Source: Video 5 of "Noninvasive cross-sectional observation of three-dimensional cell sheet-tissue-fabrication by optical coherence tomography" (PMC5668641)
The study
The authors grow cells as sheets on temperature-responsive dishes, release them by cooling, layer them into scaffold-free tissues, and use optical coherence tomography (OCT) to view living sheets in cross-section. They examine attachment between sheets or to a dish, and the beating of cardiac sheets.

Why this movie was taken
It is the double-layer case, after imaging of a single cardiac sheet. Two neonatal rat cardiac cell sheets were layered and viewed side-on in a single cross-sectional panel. Grey is the OCT signal; no fluorescent label is described. Green markers are added by analysis where the correlation of OCT signals 90 ms apart falls below a set level, which the authors count as beating. The open white arrow is an author annotation. Beating was recorded at 32 frames per second; playback is in real time. No clock or scale bar is visible in the frames supplied; resolution is about 9 µm vertically and 20 µm horizontally.

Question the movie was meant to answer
Where and when does beating occur across the layered tissue, and how does the activity of the two sheets relate?

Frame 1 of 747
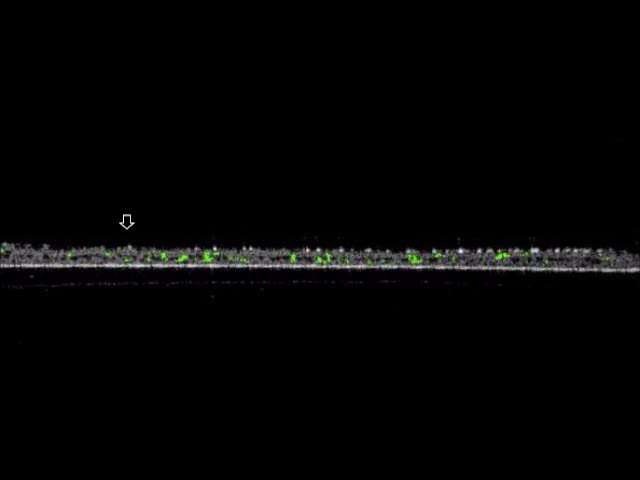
Two neonatal rat cardiac cell sheets lie stacked on a support, whose surface probably gives the strong continuous reflection beneath them. Such sheets normally contain cardiomyocytes and fibroblasts, and cooling releases them with their cell junctions and matrix intact. In the cardiomyocytes, spontaneous action potentials admit calcium, which triggers further release from the sarcoplasmic reticulum and shortens the sarcomeres; gap junctions, largely connexin 43, pass excitation from cell to cell. In other work, layered cardiac sheets form functional gap junctions across their interface within about an hour and then beat together. The movie tests whether these two sheets do so.

The sheets are touching but still partly distinct: a thin, low-scattering seam runs between them in places, probably residual fluid or loosely packed matrix, while elsewhere the tissue looks continuous. Beating markers already form scattered clusters along the tissue, some above the seam and some below, with unmarked stretches between them. So motion is patchy rather than tissue-wide at this instant, which could be the start or end of a contraction, or weak local activity. The markers report movement over 90 ms, not excitation, so a passive stretch pulled by contracting neighbours could also score. One frame cannot establish rhythm or coupling.

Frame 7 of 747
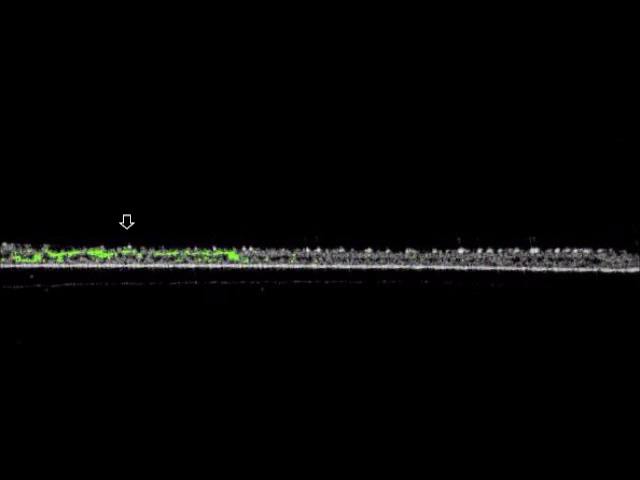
A contraction starts around the arrow and spreads along both sheets, while movement left over in the far half dies out. Over about 0.2 s, marking first gathers in patches just past the arrow, then extends both ways, and reaches the near end of the imaged section last. Scattered far-half markers fade over the same time; they may belong to the tail of an earlier beat. This order suits excitation spreading cell to cell through gap junctions, though passive pulling by contracting neighbours could look similar. The lag spans several scans, so scanning delay alone cannot explain it.

The sheets' relation also changes. Partway through, several marked columns span both sheets, so they move together there, probably where they adhere. By the end, most marking around the arrow forms a nearly continuous band in the upper sheet with the lower one largely unmarked beneath the seam, but toward the near end both sheets move. The upper sheet may be freer to move around the arrow, with the lower one restrained by its support, or the two may differ in contraction timing. Shared movement alone does not prove electrical coupling.

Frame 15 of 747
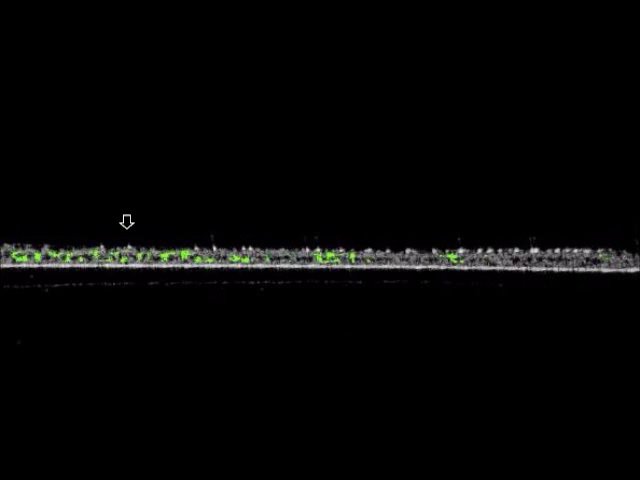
The upper sheet pauses around the arrow while movement travels outward on either side, then starts a second, weaker movement. Over the first 0.2 s, the upper sheet's band of beating markers breaks up under the arrow and lasts longer on either side. It reaches the near end, and in the other direction the leading patches step away from the arrow toward the middle, with isolated clusters farther along. This suits excitation starting near the arrow and spreading outward, though passive stretch could leave similar patches.

During the pause, marking beside the arrow drops to patches in the lower sheet and seam. The lower sheet is therefore not simply held still by its support; it may contract for longer or shift as the upper sheet holds its shortening. At about 0.25 s, patches reappear in the upper sheet just past the arrow, the region that moved first. That could be the start of relaxation after a brief held contraction. The sheets' motion is related in time but not identical, leaving electrical coupling unproven.

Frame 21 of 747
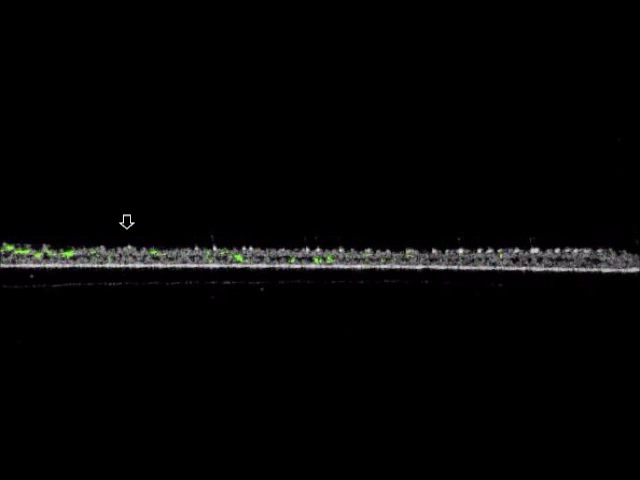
The tissue is relaxing, probably as SERCA returns calcium to the sarcoplasmic reticulum, the sodium-calcium exchanger expels some, and crossbridges detach. Over about 0.2 s the second movement passes outward as the first did: the upper sheet moves again beside the arrow, then quiets there while marking continues toward the near end. At the same time the tissue's outline heads back toward its starting shape, which favours relengthening over fresh shortening. Because each marker compares signals 90 ms apart, motion may stop somewhat before its marking does.

The last movement sits at different depths. At the near end, marking shifts from patches reaching into the lower sheet to a thin band in the upper one; beyond the arrow, the remaining patches lie mainly in the lower sheet. My suggestion that the lower sheet moves later therefore holds only locally. Local differences in adhesion, cell content or relaxation could explain this. A relaxation that follows the same path as the contraction fits a conducted beat, in which cells excited first also recover first.

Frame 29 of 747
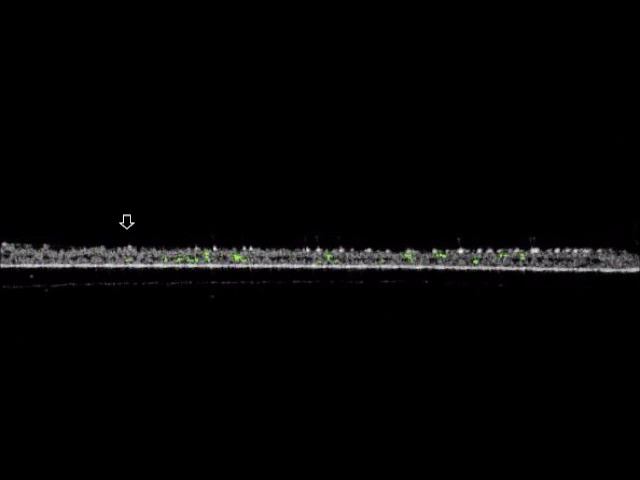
The tissue comes to rest and then begins a new beat, about 0.9 s after the first. Within about 0.1 s, the near end's upper-sheet band shrinks to a small remnant, and little else is marked except a patch in the lower sheet in the middle of the section. The tissue outline is by now close to its starting shape, so this pause is probably full relaxation rather than held shortening. About 0.13 s later, clusters mark from the arrow outward while the near end stays quiet, probably because pacemaking or conducted excitation has triggered fresh calcium release.

The first marked patches lie mainly in the lower sheet and seam past the arrow, so the upper sheet does not clearly lead this beat. Farther along, clusters lie more often in the upper sheet. Some return close to the sites seen at the very start, suggesting locally mobile or contractile cell groups that move at the same moment of each beat. Those far clusters could be late movement from the previous beat rather than part of the new one. Whether the sheets are electrically coupled remains open.

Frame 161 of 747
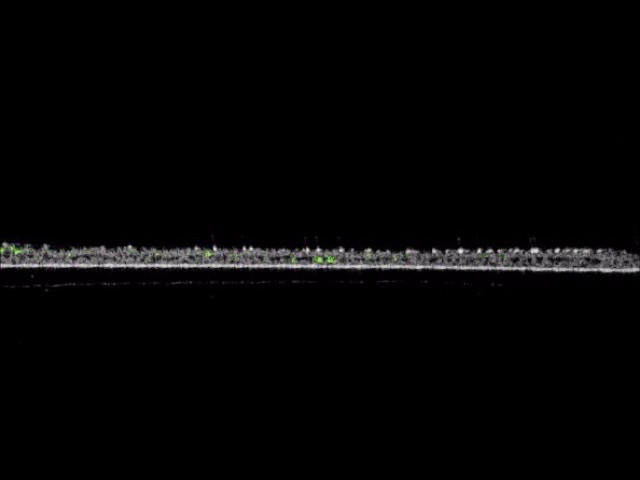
The tissue is beating regularly, about once every 0.86 s (near 70 beats per minute), and has returned almost to rest. Each beat probably begins with pacemaker-driven calcium release. In the latest one, scattered clusters give way within about 0.1 s to marking along most of the inner near half. Movement then reaches the near end about 0.15 s after this start and the middle after about 0.3 s, so the beat spreads both ways from the region around the arrow. The upper sheet forms the main band while patches of the lower sheet move with it, and the far half stays weakly mobile.

The band then breaks up, and a patchier second movement runs outward in the upper sheet before fading at the near end, fitting fast shortening, a brief hold and slower relaxation. Meanwhile the tissue surface and seam distort, then regain their shape.

The seam and overall thickness look unchanged after about 4 s. The sheets share one rhythm, consistent with gap-junction coupling, but mechanical pulling could still contribute.

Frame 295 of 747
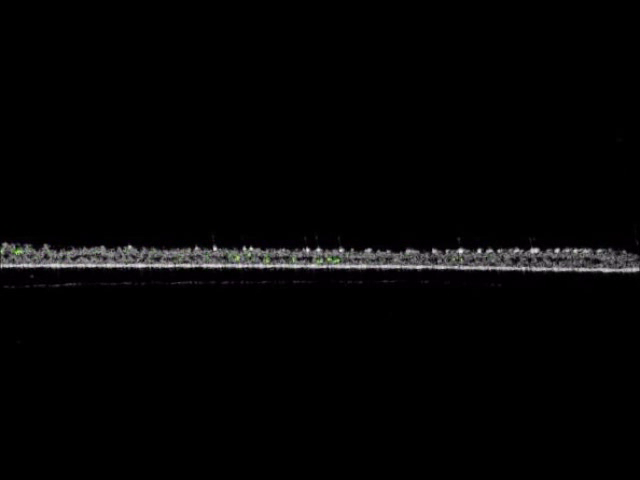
The two sheets keep the same beat, about once every 0.86 s with similar extent, so pacemaking and calcium cycling appear stable over this further 4 s or so. Thickness and seam are also unchanged, with no sign of the sheets separating or fusing further.

In this beat, marked clusters in both sheets appear first inside the near half, then merge and extend to the near end about 0.15 s later, repeating the order of the earlier beats. Conduction toward the near end is plausible, though passive pulling could do the same. A weaker second movement follows about 0.4 s after the first, again reaching the near end last, as expected if relaxation retraces the path of contraction.

Toward the middle of the tissue, marking first spans both sheets, then persists mainly in the lower one, while the near end finishes in the upper. Because this recurs, it probably reflects fixed local differences in cell content or adhesion. The far half again moves weakly, perhaps with fewer contractile cells or firmer anchorage. A shared rhythm still cannot prove electrical coupling.

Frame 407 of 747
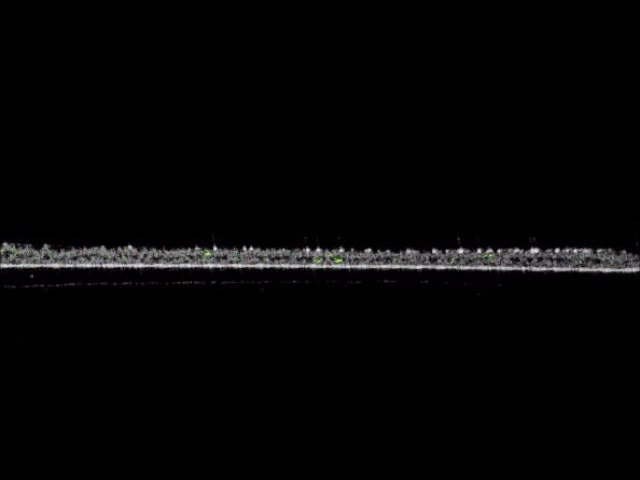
The two sheets keep their shared rhythm for another 3.5 s, at about 0.86 s per beat, with resting thickness and seam unchanged, so pacing and adhesion look stable.

The latest beat repeats the spread toward the near end. The first patches lie largely in the lower sheet and seam; within about 0.1 s the strong marking is mainly in the upper sheet with columns reaching into the lower one. It arrives at the near end about 0.1 s later as its starting zone quiets. Conduction through gap junctions remains plausible. The few far-half clusters marked at this moment sit ahead of any continuous front and may be late movement from the previous beat. A second, patchier movement then crosses the near half and ends mostly in the upper sheet at the near end.

Near that end, part of the lower sheet bulges beneath a more open seam, stays deformed while largely unmarked, then flattens at rest. It is probably holding a contraction or being displaced by neighbours, so an unmarked patch need not be relaxed. The seam's opening suggests weak local adhesion, and the marked columns firmer contact. Electrical coupling across the interface remains unproven.

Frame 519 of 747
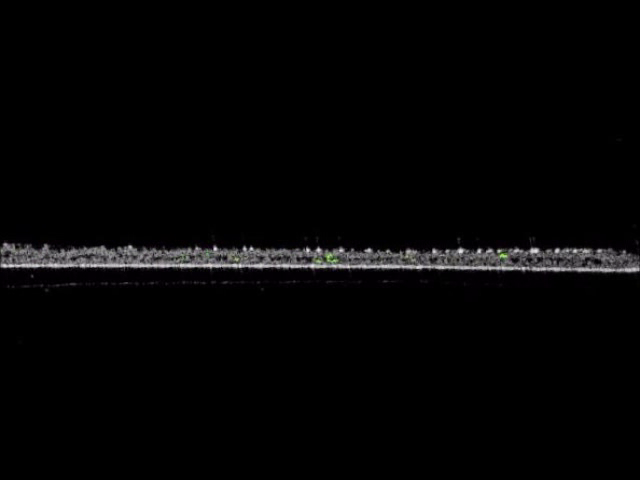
The two sheets hold their 0.86 s rhythm, resting thickness and seam through about four more beats (3.5 s), so pacing and adhesion remain stable. The far half, however, is marked only about half as much or less per beat as before, while the near half is not. Its motion has probably eased below the marking level rather than stopped.

The latest beat separates shortening from relaxation. The inner near half moves strongly, quiets, then moves again in patches; the near end repeats this about 0.1–0.2 s later. There, the first burst spans both sheets, but the second is mainly in the upper sheet and fades slowly. The lull is probably peak shortening, since the tissue stays deformed through it, and the second burst calcium removal and relengthening. A similar delay in both phases favours conducted excitation, although passive pulling is not excluded.

The beat's first patches lie largely in the lower sheet, about 0.06 s before the upper band forms. Small clusters in the middle's lower sheet and the far half's upper sheet mark about 0.1 s before the main burst and have returned now. They may be the most delayed movement of the previous beat, or the start of the next. Electrical coupling between the sheets remains unproven.

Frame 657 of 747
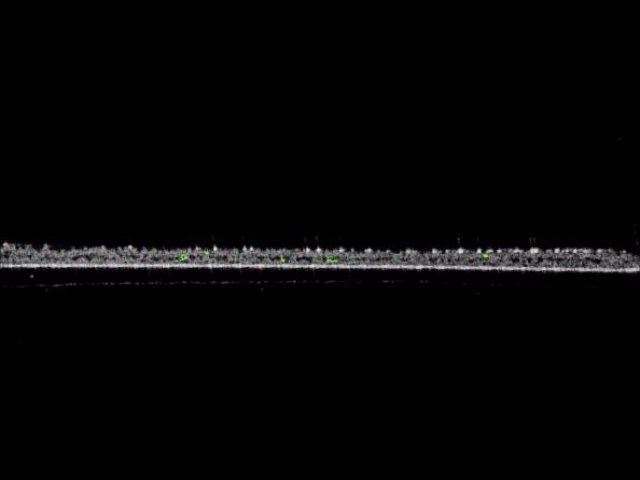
The two sheets keep beating together at about 0.86 s per beat through roughly five more beats, and resting thickness and seam are unchanged, so pacing and adhesion have held throughout. The far half remains less marked than in the earlier beats.

The latest beat starts strongly in the inner near half, mostly in the upper sheet with columns reaching into the lower. Movement arrives at the near end about 0.15 s later, and a weaker, patchier edge works toward the middle over about 0.3 s. Excitation may therefore reach this section within the inner near half and spread both ways, though the slower edge could be passive stretch. As before, the near end moves through both sheets first, then mainly in the upper during probable relaxation.

The small clusters in the middle and far half return at the same moment of each beat, so they are driven by the shared rhythm and are not marker noise. Across the far half, sites farther from the arrow mark later, the farthest just before the next beat. That order suits late outward movement from the previous beat better than a trigger for the next, although each site could be reporting shortening or relaxation. A shared rhythm still leaves electrical coupling unproven.

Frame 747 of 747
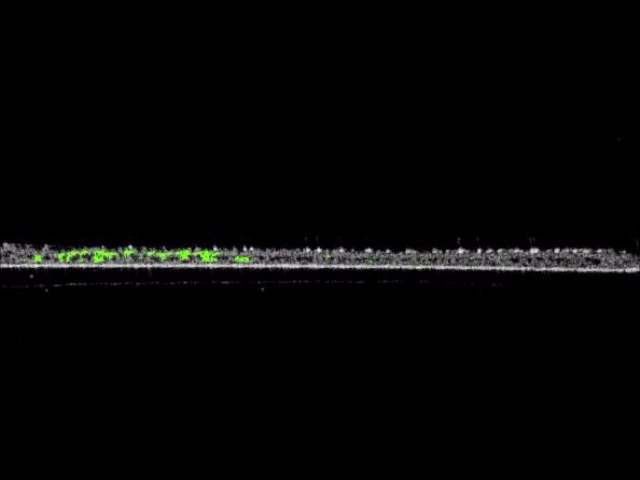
The two sheets enter another beat along almost the same path as the one about 0.9 s before, after roughly three cycles in 2.8 s. Marking in the inner near half returns nearly site by site, as an upper-sheet band with columns reaching into the lower sheet. Such repeatability suggests a stable pacemaker source and fixed sites of adhesion and contractile cells.

In the last full beat, movement reaches the near end about 0.2 s after its start, while a patchier edge in both sheets works toward the middle over about 0.3–0.4 s. The spread is therefore outward in both directions from the inner near half. However, neonatal rat monolayers elsewhere conduct at roughly 19 cm/s (PMC5431527), so the slow edge may be passive stretch or slow local contraction; without a scale bar I cannot tell.

Resting thickness and seam remain unchanged. The sheets share a rhythm, with motion differing locally by depth; electrical coupling remains plausible but unproven.

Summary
Two layered sheets of neonatal rat heart cells beat spontaneously for about 23 s, once every 0.86 s (about 70 per minute). Some 27 full, evenly spaced cycles occur in the near half, so pacemaking there is stable. In each beat, excitation probably triggers calcium release and rapid sarcomere shortening; the tissue then holds its deformed shape briefly, and slower calcium removal lets the cells relengthen. Movement in the near half occupies about 0.7 s of each cycle.

Every beat starts in the inner near half, just past the arrow, and spreads both ways. It reaches the near end about 0.2 s later and the middle after about 0.2–0.3 s. A second, weaker movement retraces the path toward the near end about 0.35 s after the first, as expected of relaxation. The near end often finishes in the upper sheet, while a patch toward the middle keeps moving in the lower. The far half moves weakly, and its marking falls to about half or less after roughly 12 s.

At rest, thickness and the seam between sheets stay unchanged, so adhesion neither failed nor visibly advanced.

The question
The movie answers this partly. It shows clearly where and when movement occurs: mostly in the near half, in both sheets, once per shared cycle. Frame 747 shows the active pattern, frames 161 and 519 near-rest, and the kymograph the repeated involvement of both depths. The sheets move on one rhythm, with local differences by depth and phase (frame 21). Neither sheet clearly leads: in about half the beats the lower sheet or seam marks one sampled step (0.06 s) earlier, and in the rest they start together.

It does not show whether they are electrically coupled. Gap-junction conduction across the seam fits the steady shared rhythm, and other layered sheets couple within about an hour (PMC5343287), but the markers report motion, so one sheet could partly drag the other. The outward direction of spread is consistent in this section; the true path in the whole sheet is unknown. The paper's single-sheet movie shows an orderly travelling wave with two movements per beat at many sites, so this pattern does not need a second sheet.

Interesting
1. Small clusters in the middle and far half recur at fixed moments of each beat, even when the near half rests (frames 1, 161, 519). They follow the shared rhythm, so an independent rhythm or marker noise is unlikely. Across the far half, sites farther from the arrow mark later, the farthest just before the next beat. They could be slow conduction, late relaxation or passive stretch. Confidence is high for the timing, low on cause. Calcium imaging of the same section, and a repeat after stopping contraction with blebbistatin, would help separate these.

2. The far half moves weakly in every beat and is marked less after about 12 s, although total motion there changes little. It may contain fewer cardiomyocytes, adhere more firmly, or shorten out of the imaged plane, with a small decline dropping many sites below the marking level. Confidence is high that the difference from the near half is real, moderate for the decline. Troponin staining with three-dimensional OCT of the same tissue could test the first.

3. Beats contain two bursts at most near-half sites in the upper sheet, throughout the movie. The tissue stays deformed between them, so they probably mark shortening and relengthening around a held contraction. Confidence is moderate to high. Signed OCT displacement with simultaneous calcium and voltage recording would test it.

